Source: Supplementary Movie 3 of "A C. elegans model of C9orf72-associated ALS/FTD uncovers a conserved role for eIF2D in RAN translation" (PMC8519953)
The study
The authors make transgenic C. elegans carrying 75 GGGGCC repeats flanked by human C9orf72 intron sequence, a repeat expansion linked to ALS and frontotemporal dementia, and study how dipeptide repeat proteins are made from it and what they do to the worms.

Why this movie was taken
It is one of three movies of freely moving older adults (day 6) used to compare crawling between genotypes. This one is listed as a UAG ubi worm: it carries the repeat construct under the broadly active snb-1 promoter, but with a CUG codon upstream of the repeats changed to UAG; it serves as a control for C9 ubi worms, which keep the CUG. The view is a single circular field with no panels or labels and no fluorescence display; no marker is read out. Frame interval, playback speed and scale are not given. The supplement lists both Movies 1 and 2 as C9 ubi, probably a listing error; the file order and caption fit Movie 3.

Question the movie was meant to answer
How does a day-6 adult of this genotype crawl when moving freely?

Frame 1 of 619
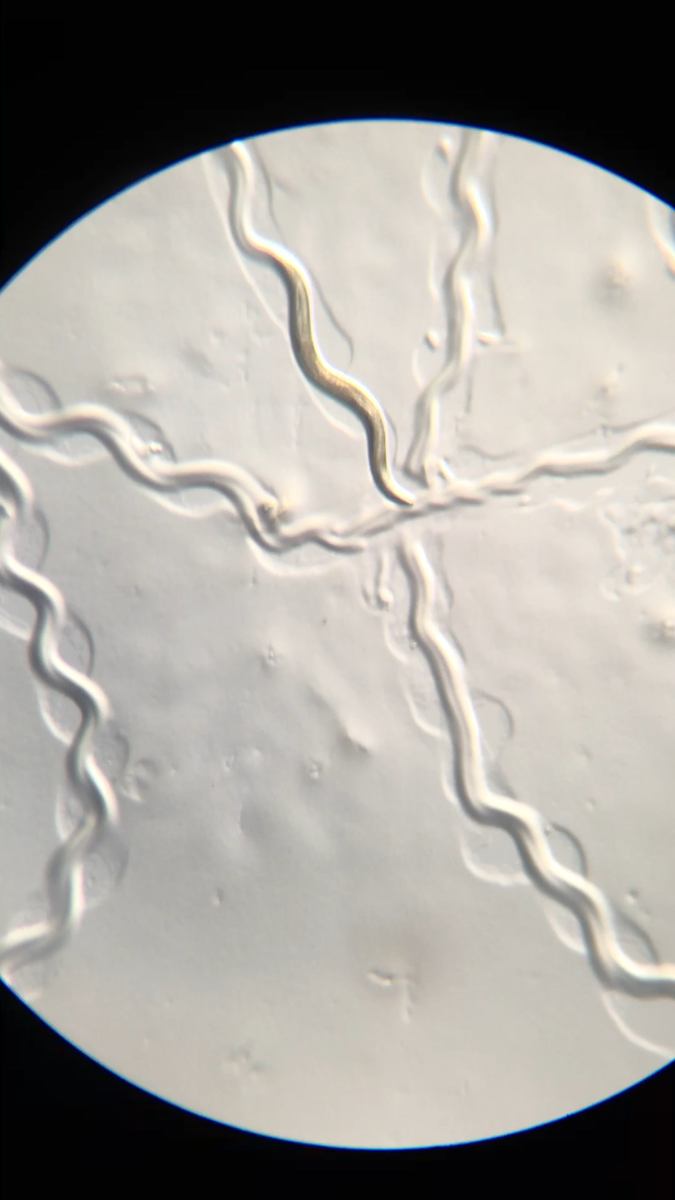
The system is a day-6 adult hermaphrodite-type C. elegans crawling on its side on agar. It crawls because cholinergic motor neurons contract body-wall muscle on one side while GABAergic neurons relax the opposite side; alternating dorsal and ventral bends travel along the body, and the surface converts the wave into thrust. Stretch feedback between neighbouring segments helps propagate it, and premotor interneurons choose forward or backward. Any damage to neurons or muscle should therefore appear as slower, shallower or interrupted waves. This animal carries the GGGGCC-repeat construct under the broad snb-1 promoter, with the upstream CUG changed to UAG. As the control, it tests whether crawling is preserved when that codon is altered; no dipeptide protein is read out here.

At the start the worm holds a smooth series of alternating bends along its body, with no coil, kink or limp straight segment, so dorsal and ventral muscle are patterned in opposition. Its dark midbody probably reflects granule-filled intestine. A wavy groove continues behind its upper end, while the lower end reaches a junction of tracks, so the lower end is probably the head and the worm was probably moving forward. The regular sinusoidal grooves elsewhere record earlier crawling, though not necessarily by this worm. One frame cannot give speed or direction.

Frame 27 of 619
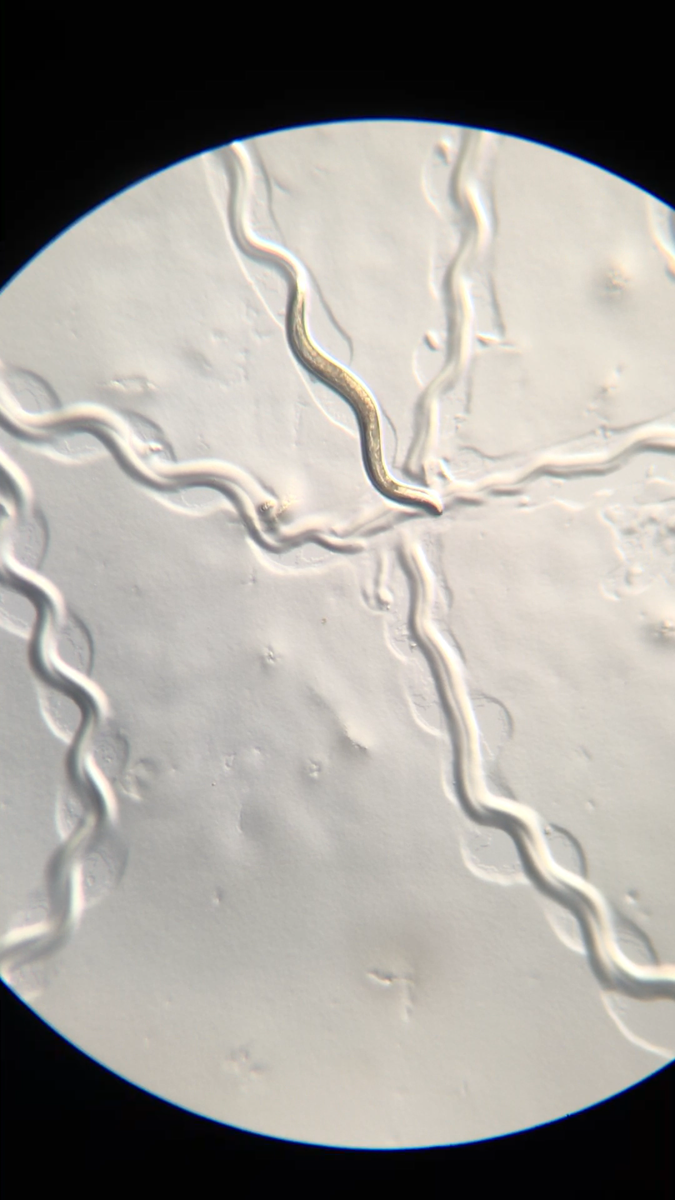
The worm is crawling forward: its lower end advances steadily into the track junction while the rear draws down and leaves an empty groove behind. This supports the earlier guess that the lower end is the head, since that end also makes the new bends, curving along the crossing track and then dipping slightly at the tip. The body slides through bends that stay almost fixed on the agar, so each bend passes backward along the worm with little slip. That requires muscle to contract and relax in sequence from head to tail, in forward crawling known to be driven by B-type motor neurons under AVB interneurons.

The advance is only about a tenth of the visible body length, without a pause or reversal, so the wave is coordinated but speed cannot be judged without a time scale. The head's turn is probably steered by head motor neurons, perhaps with the groove walls guiding it.

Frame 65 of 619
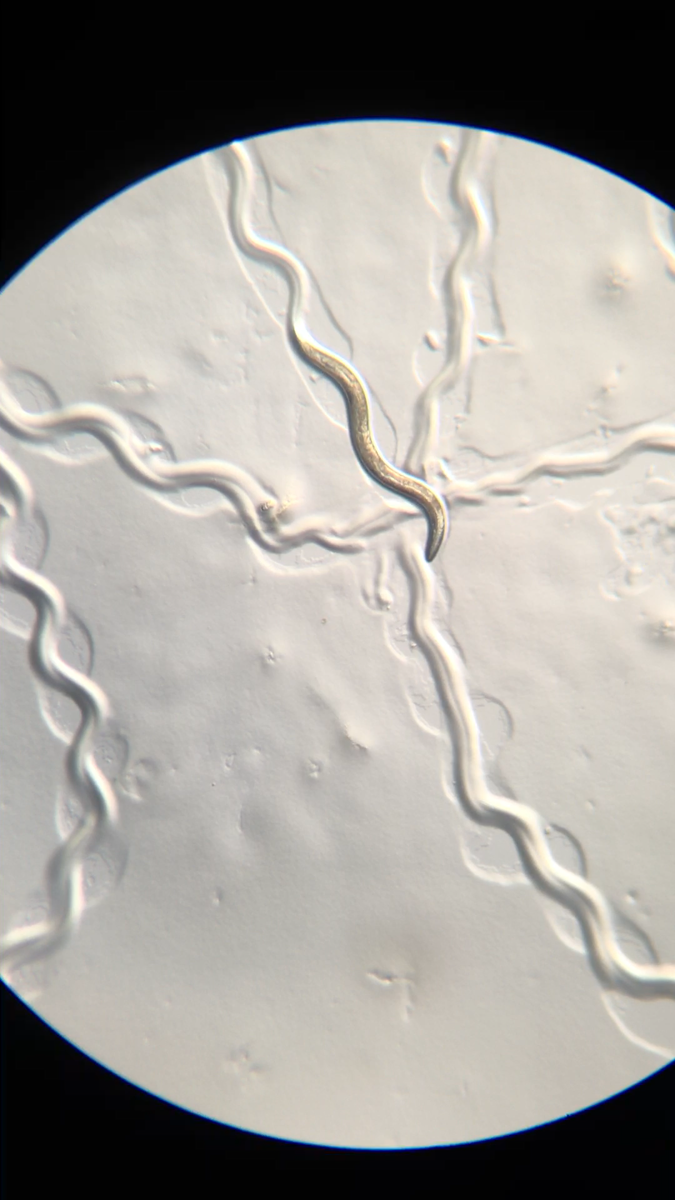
The worm keeps crawling forward and has begun a new bend at the head. Muscle on the side opposite to the previous bend now shortens, so the head swings down across the junction, first dipping at the tip, then hooking, then extending as more of the anterior body feeds through the same curve. Head motor neurons probably start this switch, with ventral cord neurons passing it backward, and stretch feedback may help. Which side is dorsal cannot be told here.

The body slides through its older bends faster than they move, but the bends are not quite fixed: they creep tailward on the agar as the tail withdraws. Each bend therefore passes tailward along the body with some slip, and thrust is good but not perfect. The advance is roughly a sixth of the body length, similar per frame to before, with no stall or reversal. The head leaves the crossing track rather than following it, which weakens the idea that this groove was guiding it; its tip now reaches the edge of the groove below, but steering by that groove is not established.

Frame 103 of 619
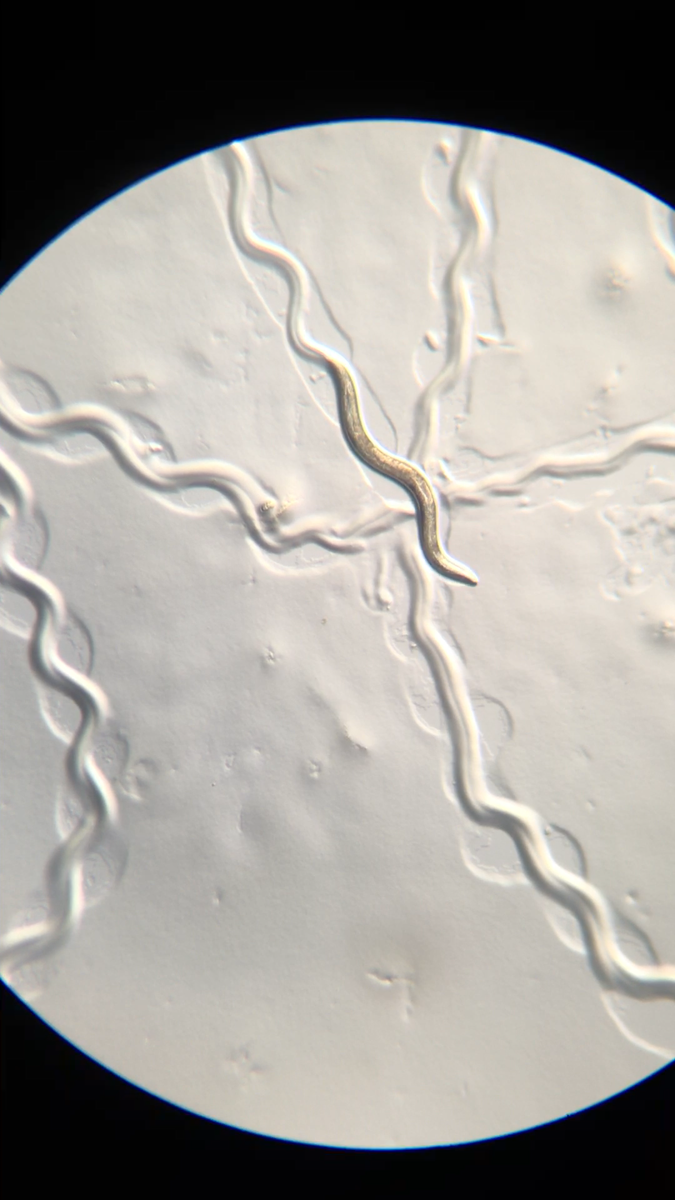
The worm reverses the direction of its head bend while still crawling forward, so the muscle on each side of the head has now taken its turn to shorten. The earlier hook first straightens; then the tip deflects the opposite way, and this bend deepens as the head advances. In other work SMD motor neurons promote head bending and GABAergic RME neurons limit its size (PMC4854516); they probably contribute here, with RMD neurons, but no neural activity is measured.

The preceding bend stays near the track junction as more posterior body slides into it, but it settles inward by about half a body width and leaves a faint arc outside it. The wave therefore still passes tailward, with visible local slip where a wide head swing becomes a shallower body bend. The head skirts the lower groove and then turns away onto smoother agar, weakening the idea that this groove steers it. The advance is roughly an eighth of the body length, without a pause or reversal: alternation is preserved in this control, though its speed relative to C9 ubi cannot be judged.

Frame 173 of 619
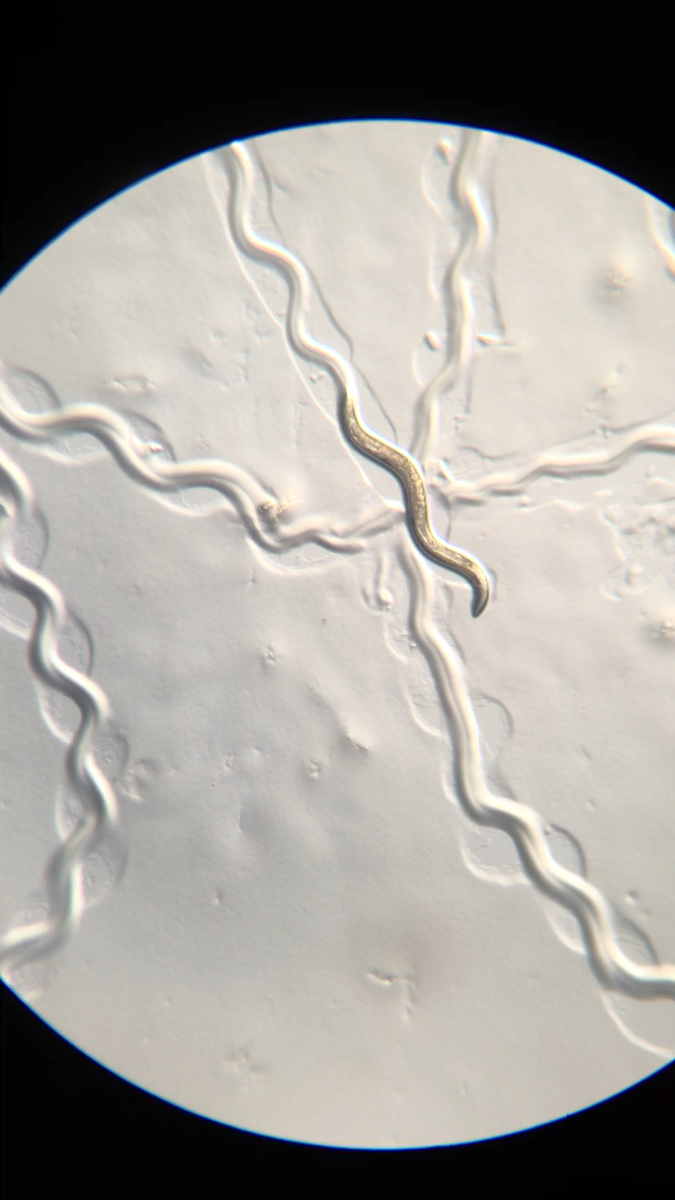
The worm nearly stops crawling while its head keeps switching sides, completing roughly one full side-to-side cycle since the earlier hook. The bend seen last deepens briefly, then straightens. The tip curls the opposite way, swings back outward for a moment, then curls in again and ends in a clear hook, so the muscle that shortened for the earlier hook is active again. The brief swing back could be a nose movement laid over the slower bend.

The body advances about a seventh of its length over nearly twice as many frames as before, mostly at the two ends of the interval. For about 40 frames in the middle the tail creeps forward at only a fifth of the initial pace, without reversing, while the older bends still drift slowly tailward on the agar. Forward drive through AVB and B-type neurons has probably eased while the head circuit kept alternating; in other work, head and body rhythms can be partly uncoupled. Resistance from unbroken agar at the head could contribute. Spontaneous slowing is common in adults, so this cannot be attributed to the construct.

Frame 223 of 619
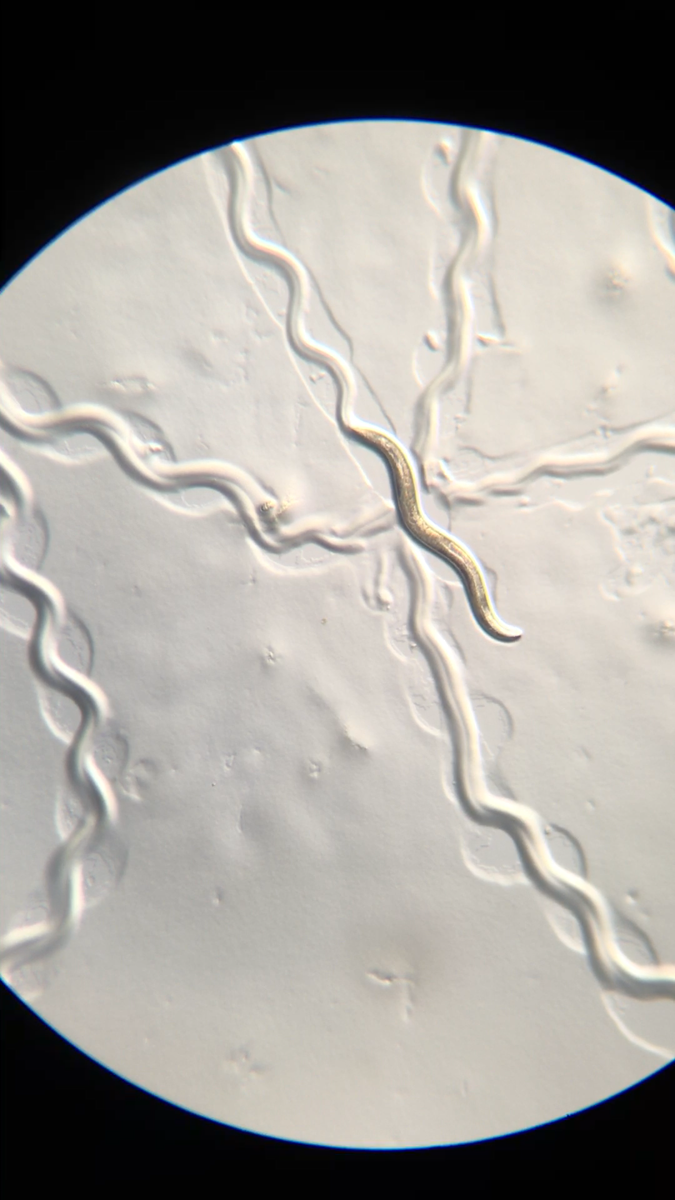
The worm switches its head to the other side again and resumes steady forward crawling after the near-halt. The muscle that made the last hook gives way: the head extends nearly straight, then its tip turns and curls the opposite way as muscle on the other side shortens. The earlier hook is not erased; it persists as a bend just behind the head, which the anterior body now fills. The tail keeps withdrawing along its groove.

The body advances about a tenth of its length. That is no faster per frame than the average of the last interval, but it is now continuous, at about half the initial pace. This head switch comes about 60 frames after the previous one, the same spacing as the one before it, so the head kept its tempo through the near-halt. That supports my suggestion that head rhythm and forward progress were partly uncoupled: the head circuit can keep alternating while thrust along the body falls. The halt itself was reversible, arguing against a fixed motor failure in this control animal.

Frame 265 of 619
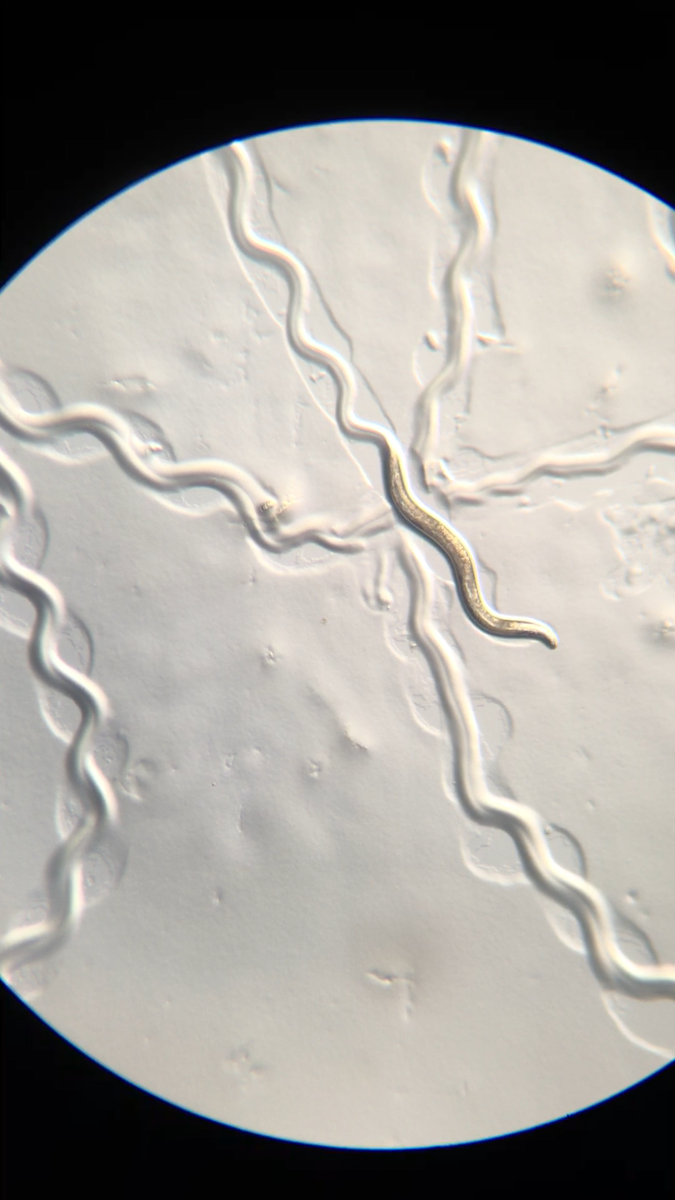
The worm keeps crawling forward and switches its head bend once more. The muscle that curled the head at the end of the last interval first deepens its bend, interrupted early by a brief opposite dip of the tip. The head then straightens and its tip hooks to the other side as the opposing muscle shortens. The early dip was shallow and did not grow into a body bend, so it was probably a small foraging movement of the nose, in other work linked to RMD motor neurons and IL1 and OLQ neurons, laid over the slower crawling rhythm.

The larger curl persists as a bend behind the head, and the anterior body feeds into it while the tail withdraws along its groove. The advance is again about a seventh of the body length, in slightly fewer frames, so recovery continues. Because the head is still pushing through unbroken agar, surface resistance now looks a weaker explanation for the earlier slowing; a transient dip in forward drive fits better, though neither was measured.

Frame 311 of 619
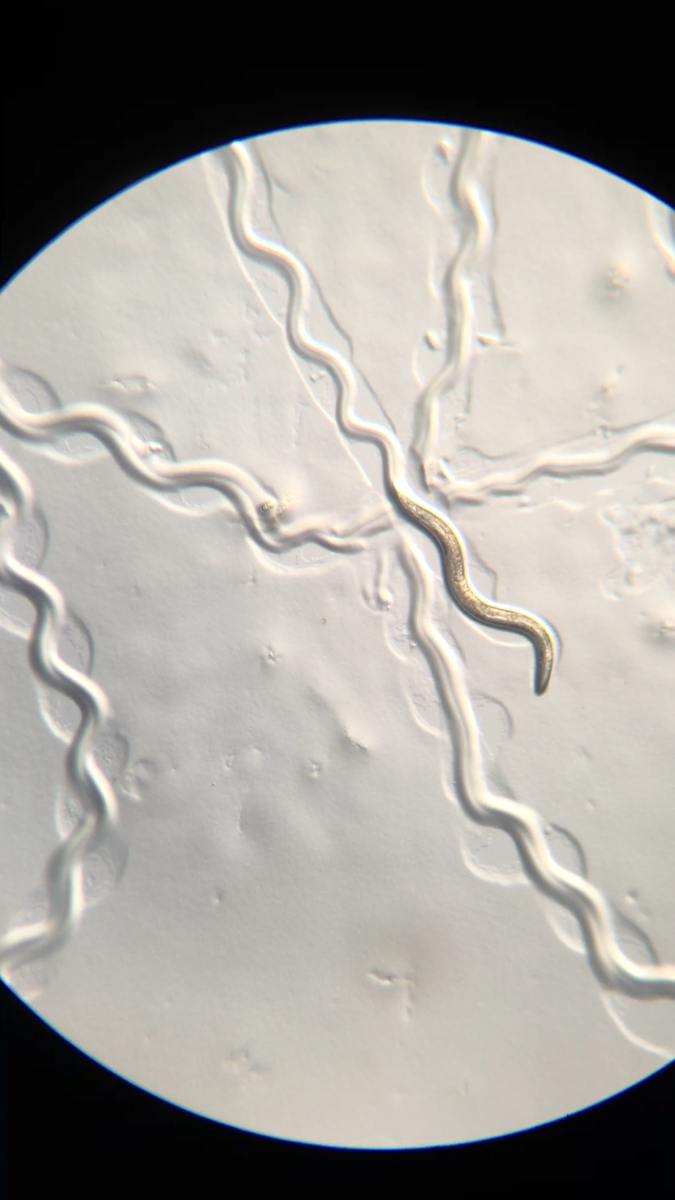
The worm keeps crawling forward, but this time the head does not switch sides. The muscle that began the last hook keeps shortening until the head points sharply down across the agar. The tip then relaxes and extends while the curve stays behind it. So this hook grew into a full body bend, unlike the earlier brief dip, which supports treating that dip as foraging laid over the crawling rhythm. Opposing head muscle may be about to take over, but no opposite bend has formed yet.

The tail withdraws farther along its groove, and the body again advances about a seventh of its length, so the pace is roughly held. The bend just behind the head has shifted sideways toward its inner side, leaving a faint arc of its former edge, as an earlier bend did at the track junction. Probably the strong head bend pushes back on the neck where unbroken agar gives only a shallow groove. Such slip is common on agar and does not point to weak muscle.

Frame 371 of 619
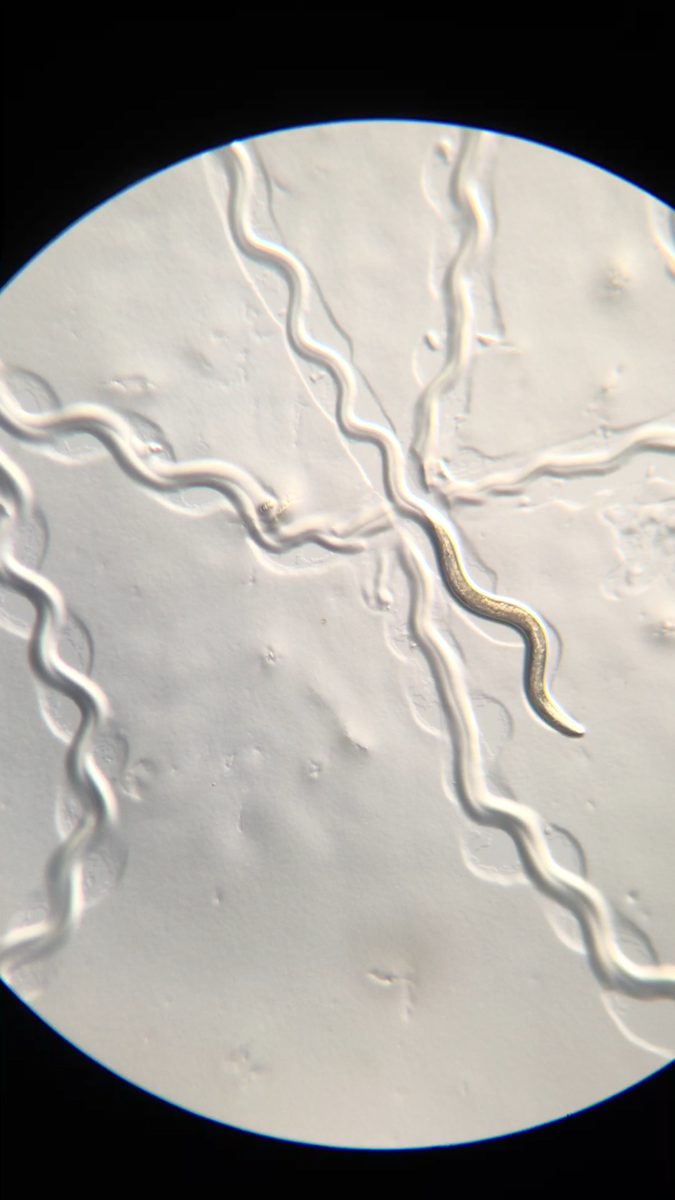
The worm now makes the switch that the last note left open, and keeps crawling forward. The head muscle behind the hook shortens a little more, then gives way: the head extends, its tip deflects to the opposite side, and this grows into a hook before the tip straightens again. The previous curve remains behind the head as a body bend. That bend had lasted just under 70 frames, only slightly longer than the 60 to 66 of the three before it, so the head circuit is alternating at its usual tempo. Release of the old muscle and takeover by its opponent probably involve reciprocal head motor neurons, with stretch feedback possibly timing the switch, as in other work where proprioceptive thresholds explain the rhythm (PMC8560089).

The tail withdraws and the body advances about a sixth of its length, roughly holding its recent pace without a reversal. The bend behind the head again slips toward its inner side, leaving an arc outside it. Similar arcs flank bends in older grooves, so this is probably routine settling of a wide head swing into a shallower body wave, a better fit than my idea of the head pushing back on the neck.

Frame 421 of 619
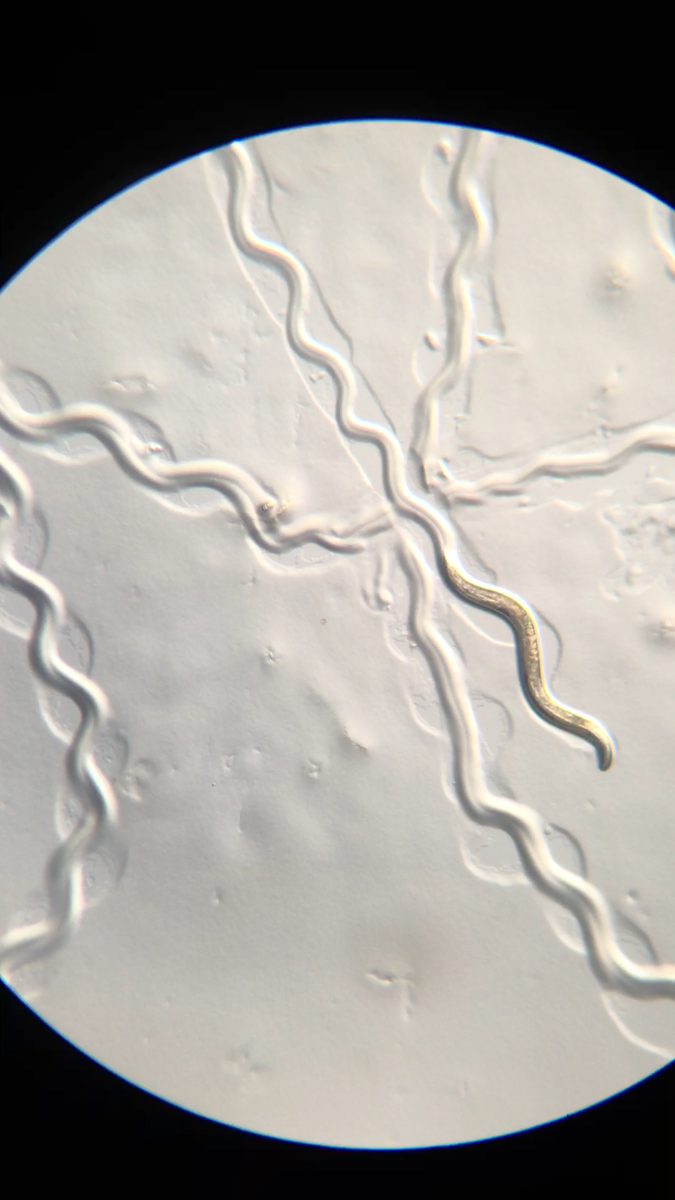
The worm continues forward and switches its head bend again, after first completing the bend it had begun. The tip dips briefly to the opposite side, then swings back and extends along the original curve. Only later does the opposing muscle take over, hooking the tip sharply down and deepening that hook. The straightening at the end of the last interval was therefore a pause within the bend, not its end.

This resembles the earlier dip that failed to become a body bend, so a small foraging movement is again likely, although a premature, aborted switch could look the same. The later hook lasts and deepens, as expected of the slower crawling rhythm, probably with stretch feedback helping to release the old bend.

Meanwhile the tail withdraws and the body advances about a seventh of its length, close to the recent per-frame pace. The older bends still pass tailward without a reversal, so this control animal's head-to-body coordination remains intact.

